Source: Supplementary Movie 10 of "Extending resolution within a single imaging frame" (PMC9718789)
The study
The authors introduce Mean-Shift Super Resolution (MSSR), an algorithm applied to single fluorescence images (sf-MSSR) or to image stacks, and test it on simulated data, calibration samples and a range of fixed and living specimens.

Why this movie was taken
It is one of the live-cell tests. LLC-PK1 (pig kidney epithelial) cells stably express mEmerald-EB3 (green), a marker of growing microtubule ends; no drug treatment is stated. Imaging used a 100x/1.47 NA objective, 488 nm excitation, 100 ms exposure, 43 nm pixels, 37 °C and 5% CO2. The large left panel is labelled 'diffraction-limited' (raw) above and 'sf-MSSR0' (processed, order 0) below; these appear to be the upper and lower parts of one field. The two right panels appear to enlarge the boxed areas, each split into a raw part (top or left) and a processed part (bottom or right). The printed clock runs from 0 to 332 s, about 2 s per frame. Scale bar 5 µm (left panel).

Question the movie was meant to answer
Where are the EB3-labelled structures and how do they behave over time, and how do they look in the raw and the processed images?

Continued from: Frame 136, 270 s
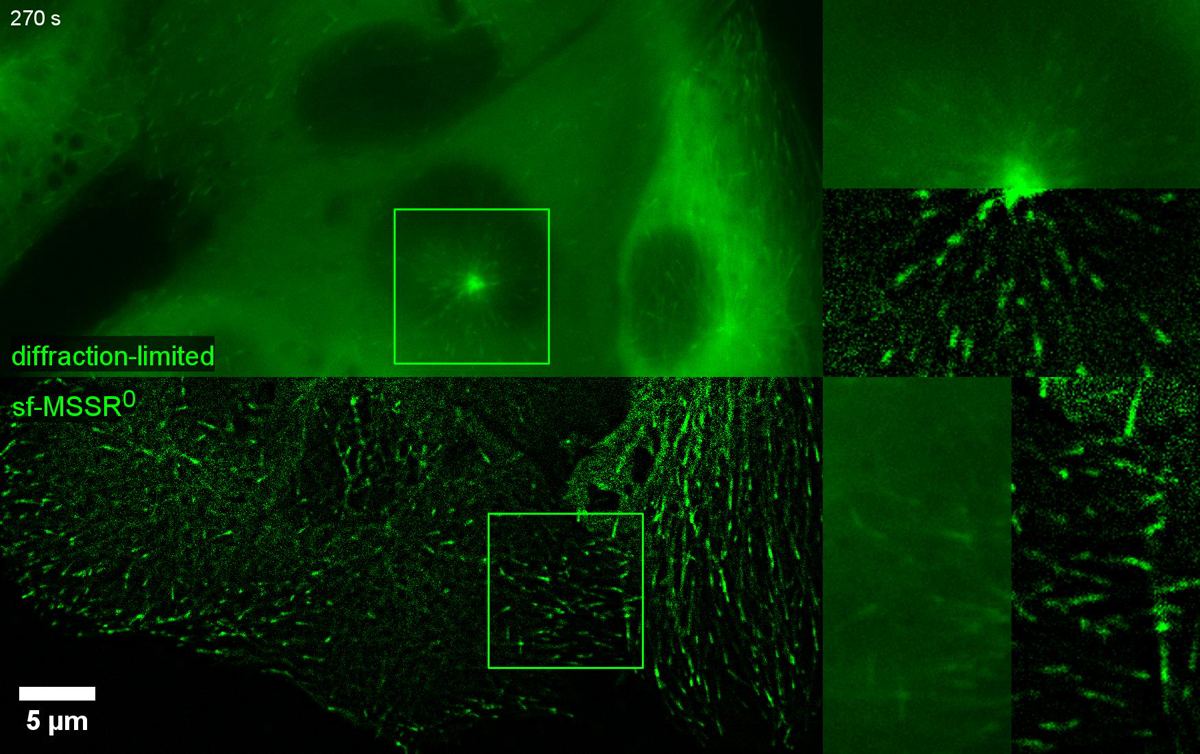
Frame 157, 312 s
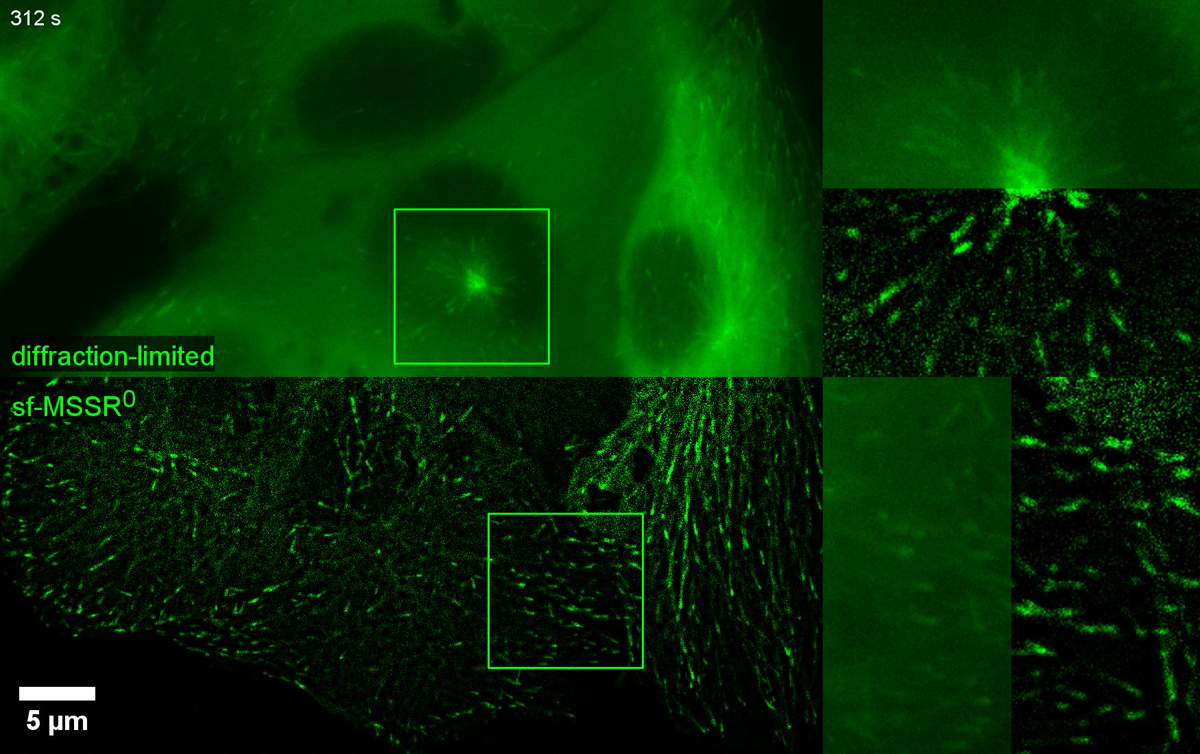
The centrosomal array is still turning over, and the burst of aligned growth on the flank away from the elongated neighbour runs its course. The broken EB3 line lengthens to about 4.5 µm by 276 s. By 284 s it has split into separate comets, as expected if successive ends spread out and older lattice loses EB3. Farther below, two neighbouring ends grow on diverging paths from 292 to 304 s, one gaining about 1 µm (5 µm/min) and the other about 0.6 µm (3 µm/min). Fresh short streaks splay from the centrosome at 298 s and again at 312 s, probably renewed nucleation or regrowth.

Inside the neighbour's margin, the streak seen growing by 270 s stops advancing, dims in place and is gone by 292 s, fitting a pause or catastrophe, although loss of focus is possible. Just below, an oblique streak of over 2 µm extends into the neighbour's territory, brightens by 298 s and gives way to short comets by 312 s, again suggesting successive ends where the cells may overlap. Along the border line, one end gains about 1.2 µm by 294 s and another about 1.7 µm from 284 to 310 s (both 3–4 µm/min), again toward the neighbour's tapering end, so its fluctuations include real growth.

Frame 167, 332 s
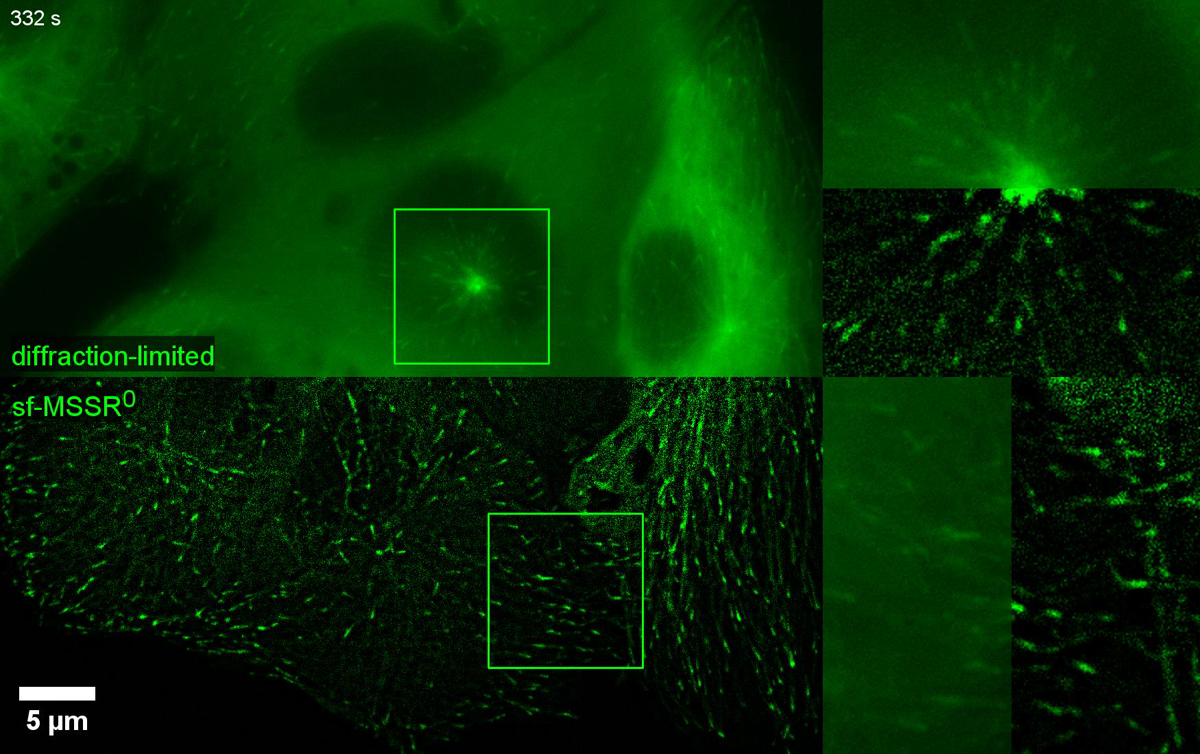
The centrosomal array ends the movie still renewing its growing ends, but they grow more slowly than at the start. Followed ends advance at a median of about 3.7 µm/min over the last 80 s, against about 4.6 µm/min over the first 80 s, and raw comets show the same trend. Light exposure could slow growth, but the movie does not test this. On the flank away from the elongated neighbour, one comet advances about 1.2 µm in 20 s (3–4 µm/min). It brightens by 318 s, then dims and breaks up by 332 s. A shrinking EB3-binding cap could explain this, as could defocus or two ends briefly overlapping. Fresh short streaks at the centrosome at 328–332 s again suggest nucleation or regrowth.

Toward the neighbour, EB3 fills a bent, broken line of about 4 µm by 328 s. Its middle then clears, leaving signal mainly near the border, as expected if successive ends followed a shared track and older lattice lost EB3. By 332 s one streak looks hooked beside the border line, perhaps a deflected end, but overlap explained an earlier kink. The line itself stays put, with an end still moving along it until about 320 s, so it is best read as a lasting track for growing microtubules.

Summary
In these pig kidney cells, microtubules grow mostly outward from centrosomes. EB3 binds the young lattice at each growing plus end and is lost as that lattice matures, so comets report growth but not shrinkage. From 0 to 14 s, comets leave the bright focus along radial paths. Followed ends typically advance at about 4 µm/min; most fall between about 1.5 and 6.5 µm/min, with occasional runs near 10 µm/min, and some slow, fade or stall. Means of 8.5–11.5 µm/min have been reported for LLC-PK1 cells with labelled tubulin (PMC5962052). The median falls from about 4.6 µm/min in the first 80 s to about 3.7 µm/min in the last. Comets keep appearing at the centrosome, consistent with nucleation or regrowth, and the radial layout lasts to 332 s although most individual ends have been replaced. EB3 repeatedly fills streaks of 2.5–4.5 µm that break into separate comets (30–36, 98–104, 174–186 and 264–284 s), probably successive ends on aligned microtubules. A sparse flank at 104 s refills by 146 s. Comets approach the elongated neighbour throughout, from another radial focus about 17 µm from the enlarged centrosome. In the neighbour, comets move along parallel tracks toward its tapering free end. A line along the border is present from 0 s, and growing ends run along it in that same direction. The free margin shifts by less than about 1 µm.

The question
The movie answers this partly. EB3 marks the centrosome, comets radiating from it, comets dense near the free margin, long tracks in the elongated neighbour and a line along its border (0 s). Comets move outward and turn over (0–44 s), and this continues to 332 s. In raw images they lie in haze and are faint near the border; sf-MSSR0 isolates them, making separations such as that at 30–36 s easier to follow. It also makes speckle conspicuous and alters relative intensities: between 36 and 48 s processed comets dim by over a third while raw contrast holds. Raw comets at 0 and 36 s, and one tracked from 72 to 82 s, support real growth. However, the large raw and processed areas do not overlap, so improved resolution cannot be verified here.

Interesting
First, streaks repeatedly become strings of comets on several sides of the centrosome (36, 104, 186, 284 s). EB3-binding sites last only about 2 s in other cultured cells (PMC8606533), too briefly for one comet to be this long, so successive ends may follow existing microtubules. I am moderately confident; labelling tubulin alongside EB3, with faster volumetric imaging, would distinguish guidance from chance overlap.

Second, ends repeatedly grow along the border line, usually at 3–7 µm/min and always toward the neighbour's tapering end (for example 44–68, 203–230 and 228–270 s). They are probably on the neighbour's outermost microtubules, since its own comets move the same way; ends deflected along the border are an alternative. I am moderately confident that this is growth, less so about which cell owns it. Tubulin and membrane labels, with the two cells labelled differently, would test this.

Third, growth slows by about a fifth over the movie, and the raw comets agree. The neighbour's tracks, nearly continuous at 0 s, also look more broken by 332 s. Light exposure could slow growth, and bleaching could push older-lattice EB3 below detection, since the raw signal also dims. I am moderately confident in the slowing and have low confidence in a biological change of the tracks. Repeating at lower light dose and comparing cells by expression level, with measurements on raw data, would test both.

